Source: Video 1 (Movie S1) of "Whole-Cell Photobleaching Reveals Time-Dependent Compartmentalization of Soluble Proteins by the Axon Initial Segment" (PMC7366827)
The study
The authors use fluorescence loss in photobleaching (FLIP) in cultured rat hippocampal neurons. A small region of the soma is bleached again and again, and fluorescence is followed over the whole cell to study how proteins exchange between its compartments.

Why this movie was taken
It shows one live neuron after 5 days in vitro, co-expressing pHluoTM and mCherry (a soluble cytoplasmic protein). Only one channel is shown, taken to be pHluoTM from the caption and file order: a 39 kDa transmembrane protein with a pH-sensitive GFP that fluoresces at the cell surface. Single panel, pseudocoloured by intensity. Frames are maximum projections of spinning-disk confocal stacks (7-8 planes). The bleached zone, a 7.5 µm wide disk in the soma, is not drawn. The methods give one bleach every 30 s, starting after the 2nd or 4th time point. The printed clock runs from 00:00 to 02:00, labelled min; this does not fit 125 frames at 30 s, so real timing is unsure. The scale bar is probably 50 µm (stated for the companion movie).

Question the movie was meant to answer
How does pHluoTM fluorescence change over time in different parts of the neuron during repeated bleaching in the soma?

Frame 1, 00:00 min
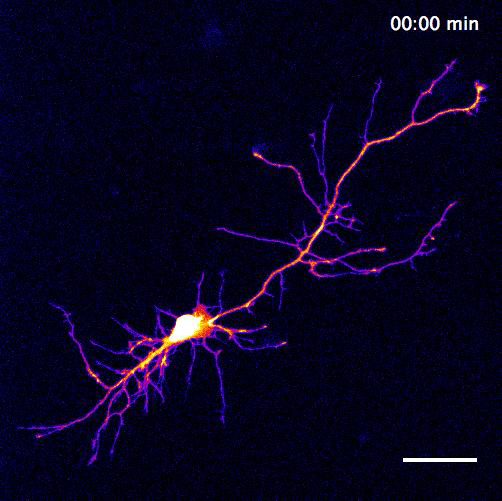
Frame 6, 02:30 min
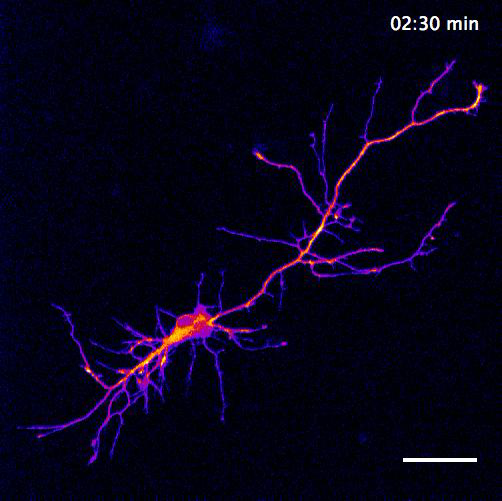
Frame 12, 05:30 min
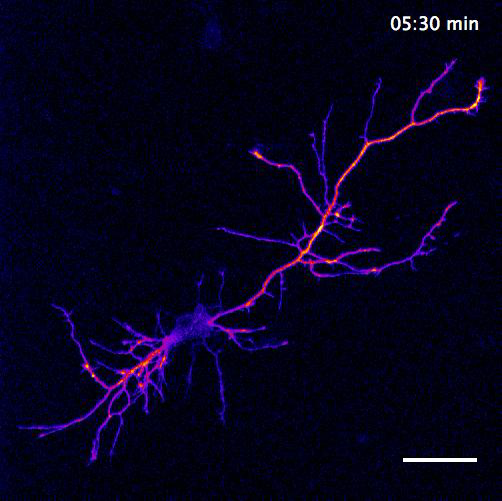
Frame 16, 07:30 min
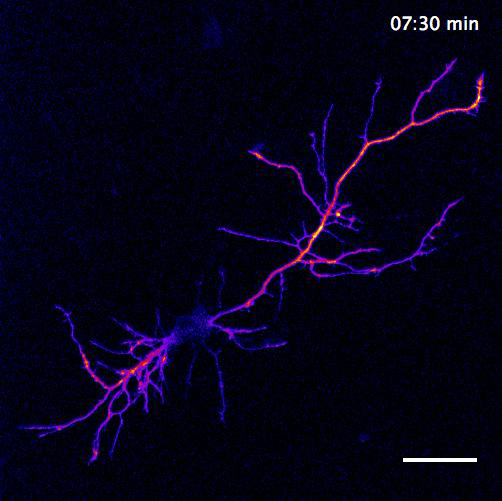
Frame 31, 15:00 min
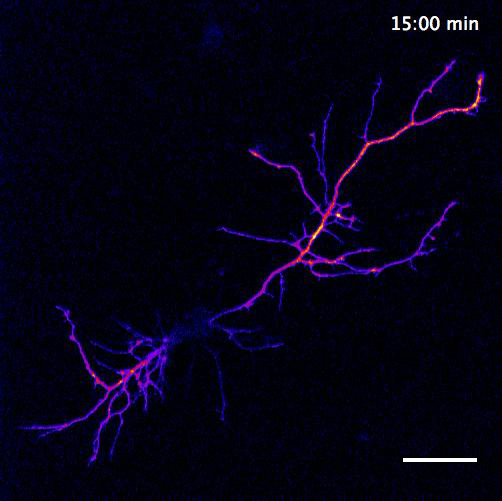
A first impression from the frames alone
A bright membrane patch travels outward along a dendritic branch like an actin wave while the branch's parent trunk is being drained. Seen: a widened bright patch near the branch base at 00:00 lies farther out at 07:30 and farther still at 14:00, leaving fainter membrane behind. The notes measure about 36 µm in 14 min (2-3 µm/min) if the bar is 50 µm. It is already present before bleaching starts, and it moves away from the somatic sink, so bleaching or diffusive drainage does not explain it. Established: growth-cone-like actin waves in cultured hippocampal neurons move at a few µm/min and widen the shaft (papers cited in the notes). Inference: pHluoTM reports such a wave through its extra folded membrane. Actin is not labelled. A wave in a minor dendritic branch, seen through a surface reporter, could show whether waves carry membrane protein or only fold membrane as they pass.

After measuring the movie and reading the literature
A growth-cone-like swelling travels along a dendrite branch
In one young cultured neuron, a bright swelling with small moving protrusions travels about 30 µm outward along one side branch of a dendrite in 14 minutes, pausing once and fading before the tip; it looks like an already described actin wave, although actin itself was not labelled.

What cannot be tested comes first. Actin was not labelled, nothing was inhibited, and only one neuron was filmed. The finding is one event, in 1 of 9 traced segments of that neuron. The cause is inference.

The movement is real. On one side branch of the lower-left dendrite, a bright swelling lies about 14 µm from the branch base in the first frame, 22-24 µm out at frames 7-15 and 44 µm out at frame 29. It then fades, about 26 µm short of the tip. The kymograph shows a continuous diagonal ridge, and peak time rises with position beyond anything in 2000 time shuffles. Net travel is 29 µm, not 36. It moves at about 2.4 µm/min, nearly stalls for three minutes, then moves at 3.0 µm/min. The earliest part is the weakest, because two or three bright spots lie side by side there. Drift and repeated frames are excluded.

The patch resembles a small growth cone: it flares and throws out short side protrusions. The mCherry movie of the same cell supplies a test that the first reader lacked. As the swelling arrives 21-24 µm from the base, mCherry there rises from 178 to 297 while it falls everywhere else on the branch, and its rise over the shaft ahead matches that of pHluoTM. Drainage towards the soma cannot do that. So, in the part that can be tested, this is a swelling that carries volume, and special folding of membrane is not needed. After about frame 13 mCherry is too dim, so the fast phase is untested.

This fits growth-cone-like actin waves. Winans and colleagues report waves at 2-3 µm/min with protrusions, raised volume and visibility with a membrane marker alone; a later paper saw them with DiI, and older work is credited with waves reaching dendrite ends. I put this at about 80%. A travelling varicosity without an actin wave is the main rival. The stall, the early fading and the lack of clear widening in some frames count against a textbook wave.

The source paper does not report it. Its text never mentions waves or protrusions. Fig 3A shows stills of this neuron and Fig 4C a decay map; neither follows the patch.

What is left as new is small: a single DIV5 example in a dendritic side branch, seen with an outward-facing transmembrane protein and fading midway. A passing gain of surface signal in the middle of the branch might suggest that waves gather surface protein, but the balance is not clean and mCherry gains equally while it can be seen, so I give that 12%.

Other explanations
1. Travelling varicosity or cargo bulge without an actin wave: about 14%. For: volume moves with it, and pHluoTM/mCherry gains are equal. Against: transient lateral protrusions and wave-like speed. Not separable without actin.
2. Stationary spots switching on in sequence: about 4%. For: several fixed spots at px 15-35 in frames 1-15. Against: smooth progression afterwards.
3. Bleaching, drift, focus or display artefact: about 1%. Against: drift 0.1 px or less, absolute mCherry rise during drainage, distal segment of the same branch steady.
4. Local exocytosis or pH change: about 1%. Against: mCherry shows the same gain.

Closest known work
PMC4805541 (Winans 2016; opened, passages read), the nearest: actin waves in cultured hippocampal neurons, 2-3 µm/min, lamellipodia and filopodia, raised volume in and behind the wave; their Video 3 shows waves with a membrane marker alone (Lyn-mCherry, DIV2). Differs: early multipolar neurites and a different membrane reporter.
PMC5741660 (2017; opened, passages): 2-3 µm/min, flare the plasma membrane, also seen with DiI; DIV1-2.
PMC6168249 (2018; opened, passages): actin blobs in fly dendrites, average 1.4 µm/min, both directions, stalling at future branch sites; notes that classical waves reach dendrite ends in hippocampal cultures.
PMC3737352 (2013; opened, passages): PIP3-rich growth-cone-like waves, 6-8 µm/min, both directions.
PMC5372798 (2017; opened, passages): waves as propagating membrane deformations; nascent axons carry about twice as many as dendrites.
Left as new: one example at DIV5 in a dendritic side branch, seen with an outward-facing transmembrane reporter, fading midway.

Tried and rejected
Axon side branches first viewed by mistake of location. Same moving-track search on 9 segments: this branch scores 2.85 outward against 1.63 inward. Of the 8 others, six score 1.23-1.58 at most; two score higher but for other reasons: the axon trunk base (2.23 out, 2.50 in) is the region that is bright before bleaching, and an axonal side-branch end (1.94 out, 2.32 in, from frames 1-3) looks like tip retraction. Short slanted tracks exist on an axonal side branch and were not followed further. Lasting deposit behind the wave: none. Second full wave: new activity begins near the base at about frame 30, reaches about px 33 by frame 45 and drifts back, so it does not run out. Branch-tip tracking gave jumps between two positions and was not usable, so an effect on growth is untested.

